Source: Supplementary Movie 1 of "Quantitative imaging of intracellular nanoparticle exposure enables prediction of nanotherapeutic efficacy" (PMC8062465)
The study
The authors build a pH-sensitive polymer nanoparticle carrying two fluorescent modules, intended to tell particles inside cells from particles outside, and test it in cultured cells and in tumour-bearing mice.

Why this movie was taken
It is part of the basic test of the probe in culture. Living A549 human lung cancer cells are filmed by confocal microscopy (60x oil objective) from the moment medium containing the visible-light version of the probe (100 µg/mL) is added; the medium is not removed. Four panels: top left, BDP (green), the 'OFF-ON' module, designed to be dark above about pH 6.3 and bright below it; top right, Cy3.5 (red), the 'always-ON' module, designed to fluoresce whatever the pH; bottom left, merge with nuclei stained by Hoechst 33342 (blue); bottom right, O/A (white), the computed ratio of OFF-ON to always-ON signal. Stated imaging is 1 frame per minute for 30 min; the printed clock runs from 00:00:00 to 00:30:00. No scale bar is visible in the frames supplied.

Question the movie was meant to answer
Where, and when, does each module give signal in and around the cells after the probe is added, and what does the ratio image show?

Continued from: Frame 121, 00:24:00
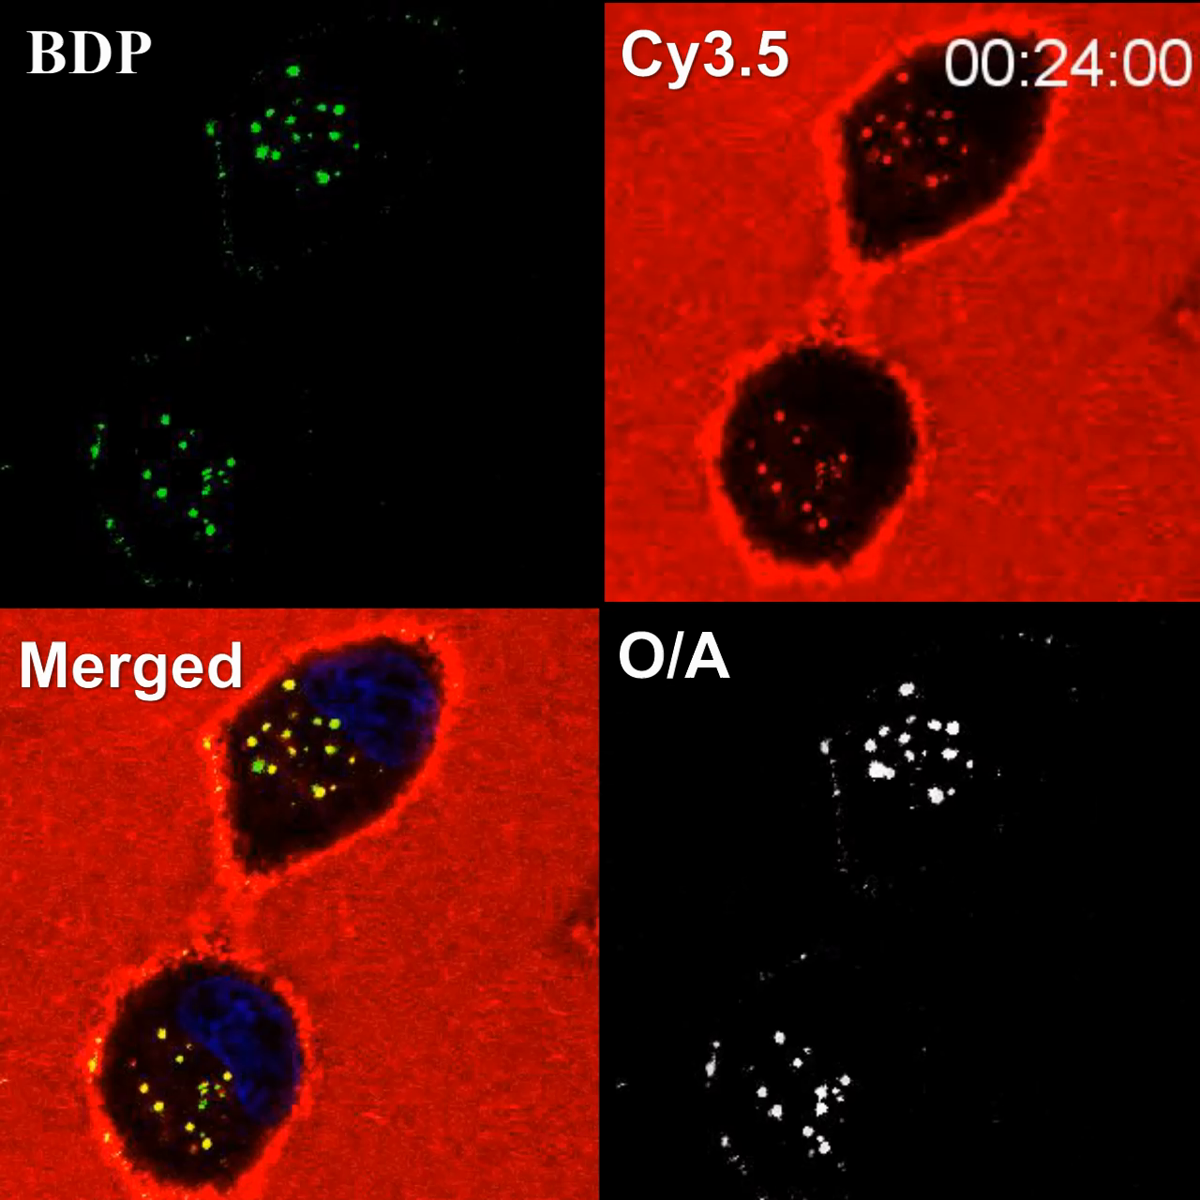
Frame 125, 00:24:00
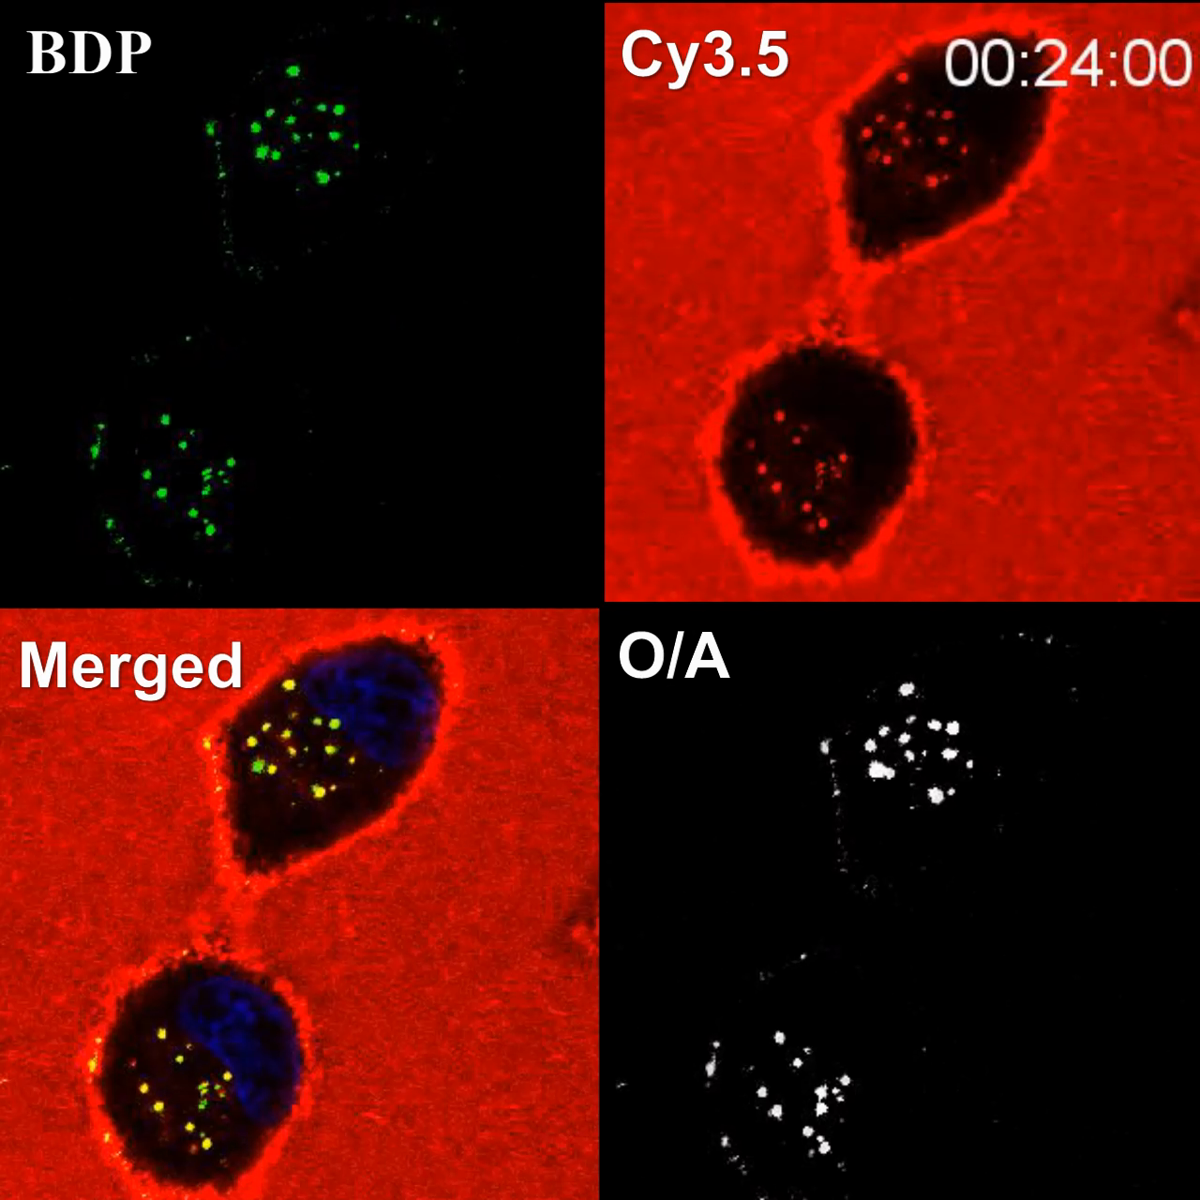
The cells show no new biology here: the clock still reads 24 min and every endosome, rim patch and nuclear outline is unchanged, so this is the same sample held on screen, not a pause in transport.

The held sample does show that the probe remains confined to vesicles. Between the puncta, the cytoplasm has almost no BDP and only a faint Cy3.5 haze, which could be out-of-focus light, and the nuclei contain no puncta. There is thus no visible sign of bulk endosomal escape, though a small, diluted leak would be missed, and BDP should switch off at cytosolic pH.

One earlier reading needs softening: the small fragments beside the lower cell's nucleus appear as stacked short dashes in both BDP and Cy3.5, so they could be one or a few vesicles jittering during the line scan rather than a chain that loosened.

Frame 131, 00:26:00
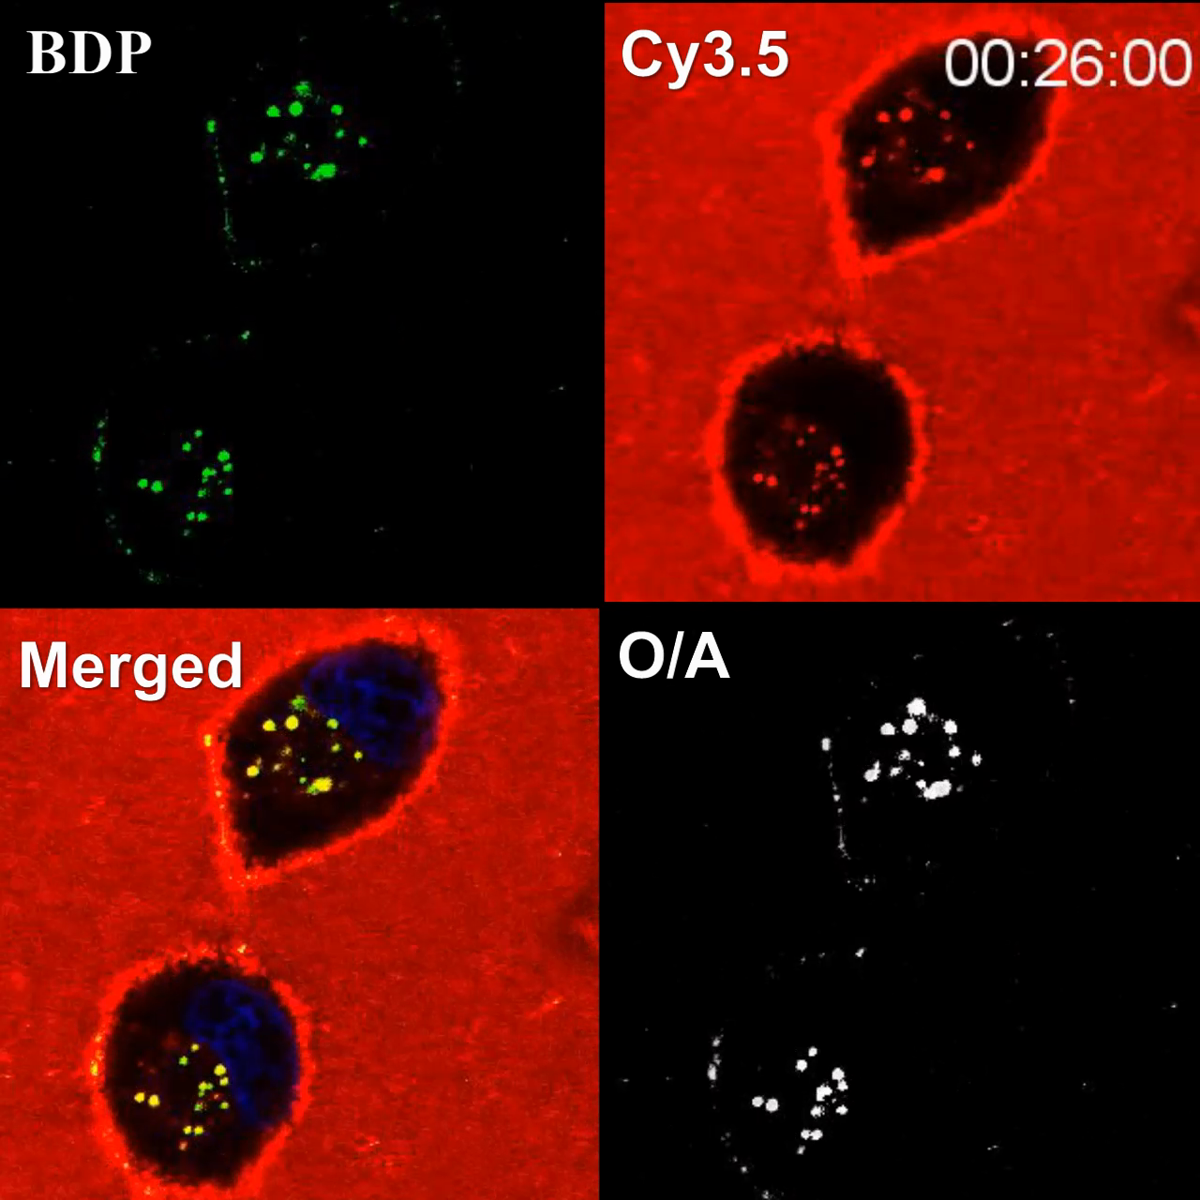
The upper cell's largest acidified bodies now look bigger, although the number of puncta has not clearly fallen. By 26 min, two bright Cy3.5- and BDP-positive endosomes sit side by side near the nucleus, and an elongated one lies across the cytoplasm. Fusion of loaded endosomes would explain this, but the elongated body could still be touching vesicles, and earlier clusters came apart. A fuzzy body at the nuclear edge is BDP-rich with little Cy3.5; it may be more fully switched, or it may have moved between channel scans.

In the lower cell, the short dashes beside the nucleus give way to several round puncta carrying both signals, so my first reading of multiple vesicles now looks better than one jittering. The punctum in its upper cytoplasm fades to a faint Cy3.5 haze after 25 min, probably leaving the section, while two outer endosomes now lie side by side, as do two at the nuclear edge.

The Cy3.5 bridge, still present at 25 min, has mostly gone by 26 min. Retraction is possible, but it has recovered before. A BDP spot stands out on the lower cell's rim near its former attachment, and on the upper cell BDP now forms an almost continuous beaded line along the edge away from the nucleus.

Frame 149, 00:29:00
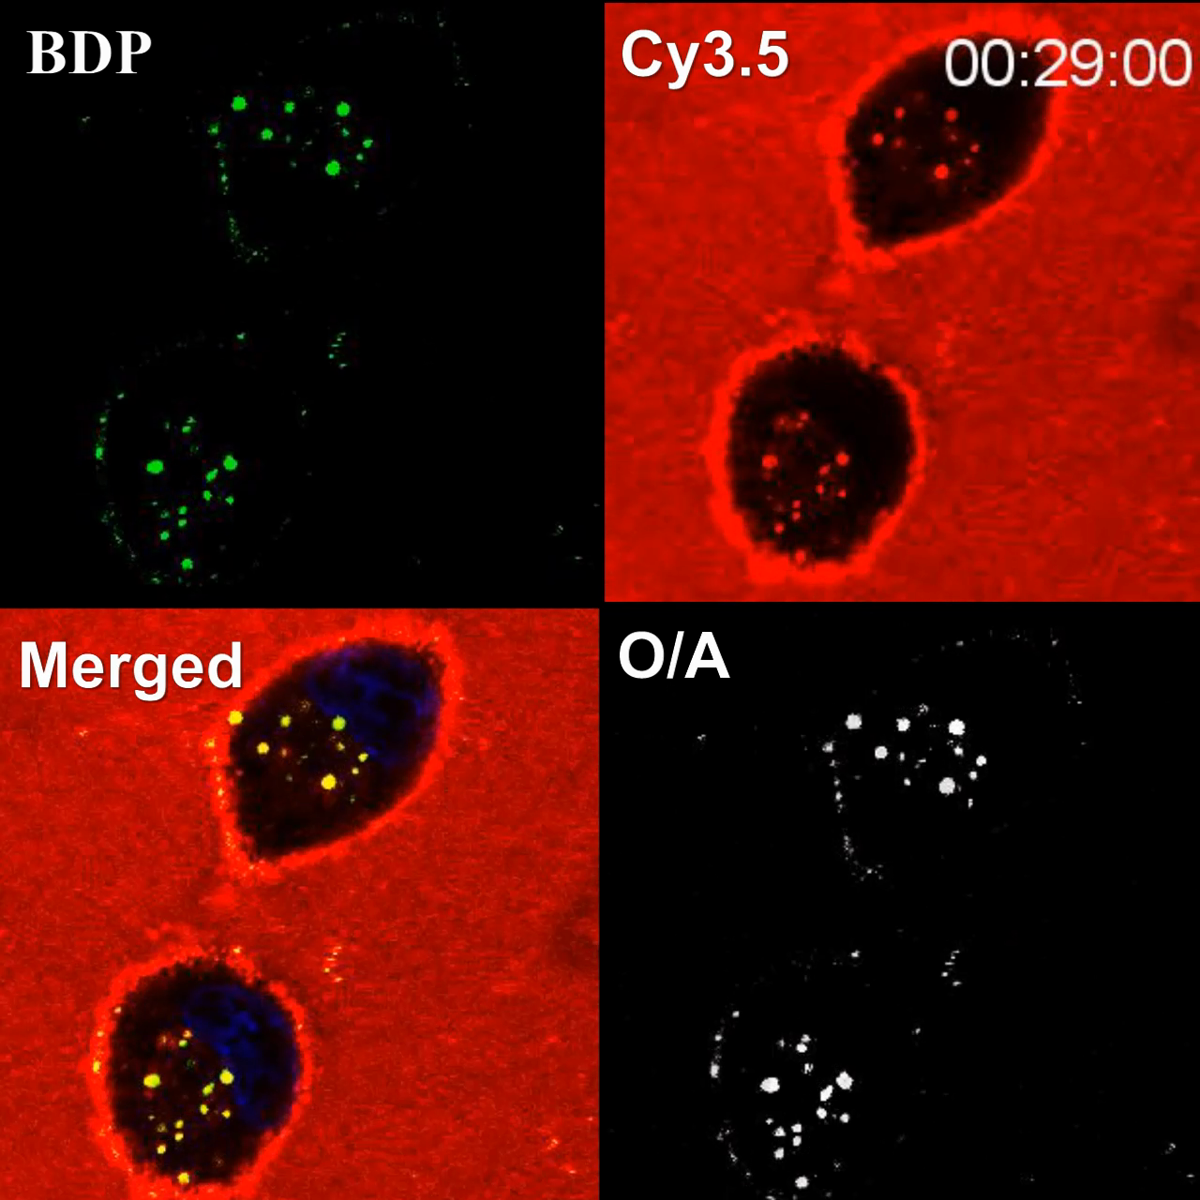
The upper cell shows less acidified probe in this section, while the lower cell's load has levelled off. The upper cell's total BDP falls by about a third after 26 min and its puncta are fewer, which fits vesicles leaving the section better than consolidation. Its elongated body becomes one rounder punctum by 27 min but with over a third less signal, so a partner probably moved away.

The lower cell gives the best fusion candidate so far. Its two endosomes at the nuclear edge touch at 27 min and appear as one rounded body at 28 and 29 min, with BDP and Cy3.5 staying within about a quarter of the pair's total. Its two outer endosomes are apart at 27 min, touch at 28 min and form one larger body at 29 min, again with no loss of total signal. Tight docking below the resolution could look the same.

Traffic still runs both ways. In the upper cell, a loaded endosome appears on the outer side at 28 min and one lies against the margin by 29 min, perhaps the same vesicle moving outward. In the lower cell, a diagonal row toward the base at 28 min breaks up, plausibly after sharing a track. Its upper cytoplasm holds Cy3.5 puncta with weak BDP, possibly less acidified cargo.

The Cy3.5 bridge leaves only a blob between the cells, through retraction or loss of focus. BDP beads line both cells' outer edges, and BDP- and O/A-bright clusters outside the cells at 27 and 29 min again limit O/A's specificity.

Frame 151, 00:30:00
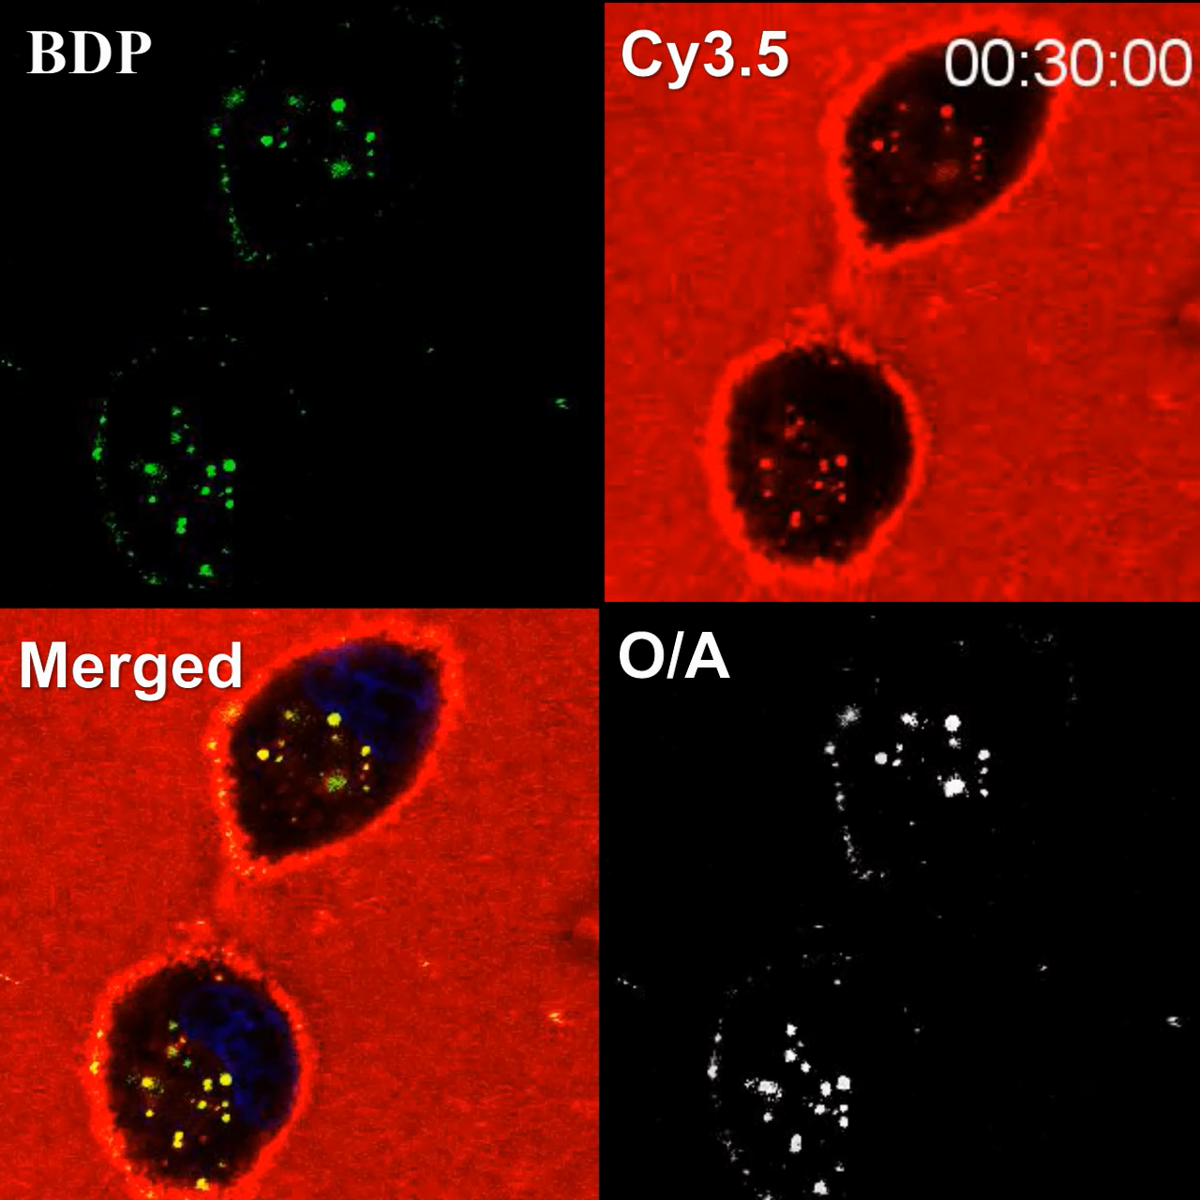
The cells end the half hour with acidified probe held in discrete endosomes that are still moving, and neither nucleus shows puncta. In the upper cell, the brightest endosome has become a diffuse patch, dim in Cy3.5 but still BDP- and O/A-positive, while its neighbours stay sharp. Rapid movement or a drop below the section is likelier than rupture, because probe spilled into neutral cytosol should lose BDP. The endosome at the margin has blurred similarly.

The lower cell's two fusion candidates now differ. The body at the nuclear edge is still single and round, three samples after the pair merged. The outer body is ragged and dimmer, with a separate Cy3.5- and BDP-positive punctum below it; together they carry roughly what the original pair did, so these two may only have docked and parted. Its upper cytoplasm shows clearer BDP puncta, consistent with further acidification or new arrivals.

A faint Cy3.5 bridge is back, so its loss was not lasting retraction. The medium and the rim near each nucleus remain BDP-poor, but the beaded line along the opposite edge, and new BDP- and O/A-bright clusters outside, mean that O/A strongly favours acidified endosomes without being exclusive to them.

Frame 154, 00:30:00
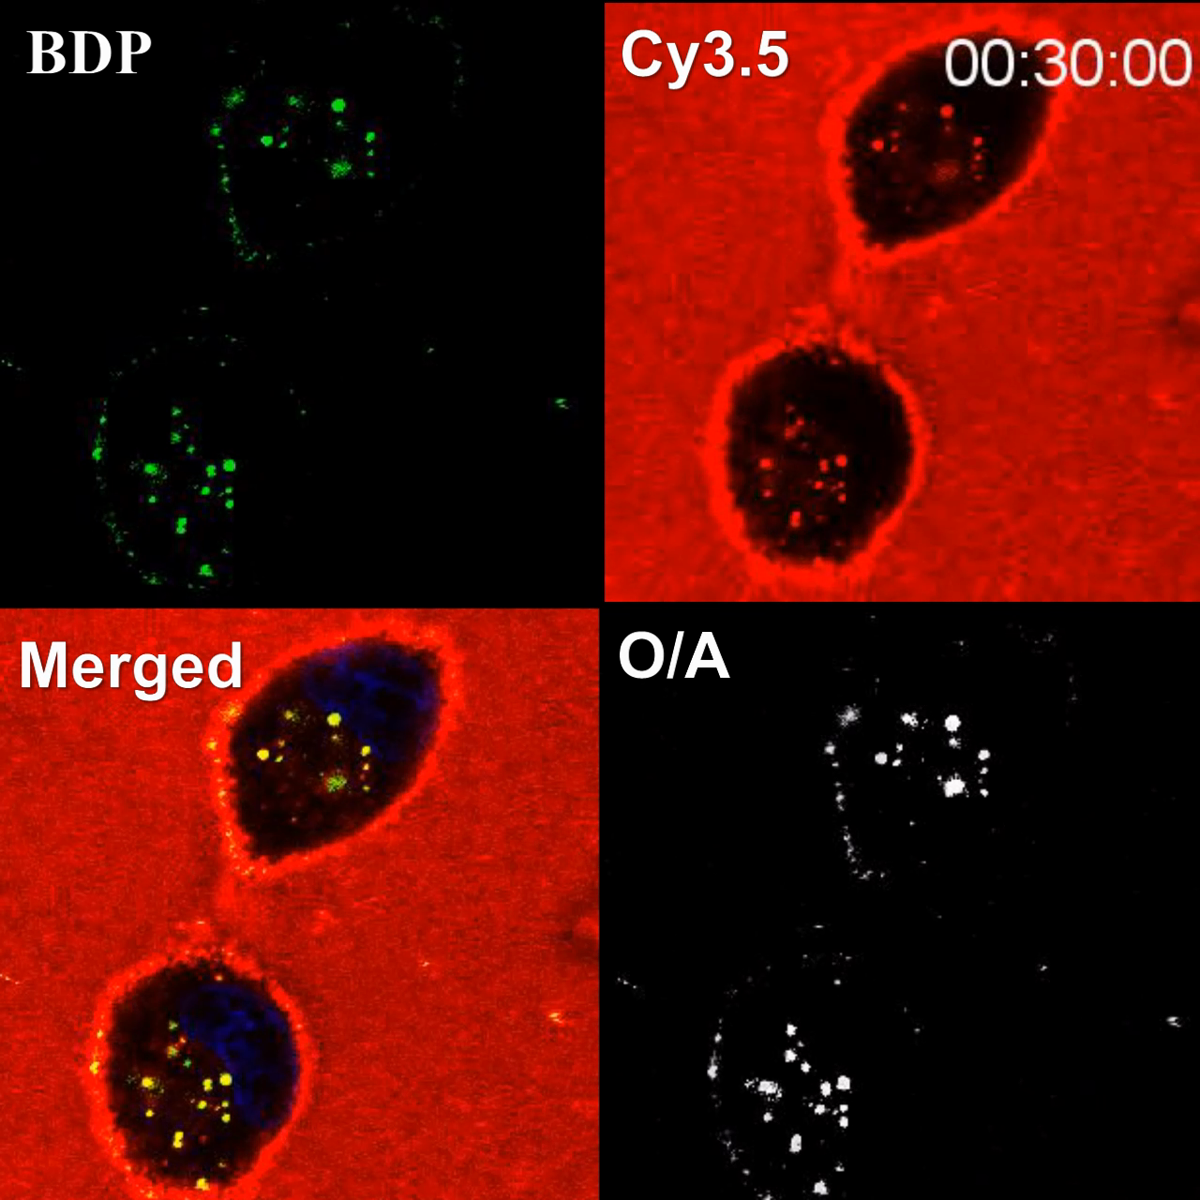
The cells show no new biology here. The clock still reads 30 min, and every endosome, rim spot and nuclear outline is unchanged, so this is the last sample held on screen, not a halt in traffic.

The held sample does show that BDP at the cell edge is one-sided. Both cells carry Cy3.5 around most of their margin, but BDP beads are several times stronger on the side away from the nucleus, next to the cytoplasm that holds the acidified endosomes. They lie within the Cy3.5 coat itself, about where it is brightest, rather than on its cytoplasmic side, and the oldest, on the upper cell, has kept its place since 0 min. Both facts favour clusters held at the surface over endosomes just beneath it, although small folds or protrusions holding endosomes cannot be excluded. Offset between the channels is not the cause, because BDP and Cy3.5 coincide closely in the vesicles inside the cells. That side does face the same way in both cells, so a tilted section could still produce the pattern.

That V-ATPase drives the switching remains an inference, since the movie includes no pump inhibitor or independent pH marker.

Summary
These two A549 cells take up probe by endocytosis and hold it in vesicles whose acidity probably switches BDP on. At 0 min, Cy3.5 fills the medium and marks a patchy coat on each cell, while the interiors exclude it. The upper cell shows its first convincing BDP endosomes by 4 min; the lower has one by 8 min and catches up by 16 min. Some lower-cell puncta carry Cy3.5 before much BDP, suggesting that uptake precedes switching. Loading continues while vesicles reshuffle beside the nucleus: between 16 and 25-27 min total endosomal BDP and Cy3.5 about double again in each cell, while Cy3.5 in the medium rises by only about a fifth. The lower cell then levels off, and the upper cell's signal in the section falls by about a third by 28-30 min. Motor-driven transport is likely. Many clusters came apart, but one pair at the lower cell's nuclear edge becomes a single round body from 28 to 30 min with its signal largely conserved, the best fusion candidate. At 30 min probe is still vesicular, with no visible bulk release. V-ATPase acidification is inferred. Nuclear Hoechst fades about fivefold, smoothly and in parallel in both cells, which suggests bleaching, and Cy3.5 in the medium doubles over the half hour, so brightness comparisons need that reference.

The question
The movie answers the question partly: clearly for location and approximate timing, not for pH. Cy3.5 reports particles in the medium and on the surface throughout (0 min), then inside cells too (faintly from 4 min, clearly 8-30 min). BDP is nearly absent at 0 min and appears mainly in cytoplasmic puncta from 4 min, becoming abundant by 16 min. O/A suppresses the medium and most of the Cy3.5-rich rim and highlights these puncta (16, 20, 24, 30 min). It is not exclusive: rim spots and extracellular clusters also light up (13, 22, 27, 30 min). Most O/A spots sit at the display ceiling, and related probes switch over only 0.2-0.3 pH unit (PMC4600749, PMC9010411), so with no pH calibration or pump inhibitor O/A reads as on or off; neither degree of acidification nor cause is established.

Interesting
First, BDP accumulates along the cell edge, beginning with one spot on the upper cell that keeps its place from 0 to 30 min, then as a beaded line on the side away from the nucleus from about 18-20 min that strengthens at 24 min. The beads lie within the Cy3.5 coat, and the channels coincide in intracellular vesicles, so channel offset is not the cause. Partly activated clusters or acidic surface niches are favoured over peripheral endosomes, with moderate confidence; a tilted section could explain the one-sidedness. A membrane dye, z-stacks, an acid-buffer wash and uptake at 4 °C would separate these.

Second, endosomes differ about twofold or more in BDP relative to Cy3.5, and some Cy3.5 puncta have little BDP (8, 19, 20, 24 min). Maturation stage, or a mix of switched and newly arrived particles, is plausible with moderate confidence; sequential scanning could mimic it. Simultaneous detection with Rab5, Rab7 and LAMP1 markers, plus bafilomycin, would test it.

Third, the tapered contact at 0 min opens into a gap by 4-8 min and keeps widening slowly to about twice the starting separation by 30 min, crossed from about 17 min by a bridge that comes and goes. This could be retraction leaving a tether, from normal motility or stress caused by probe or light. Confidence is low because focus may change. Volumetric imaging with a membrane marker and no-probe and low-light controls would help.

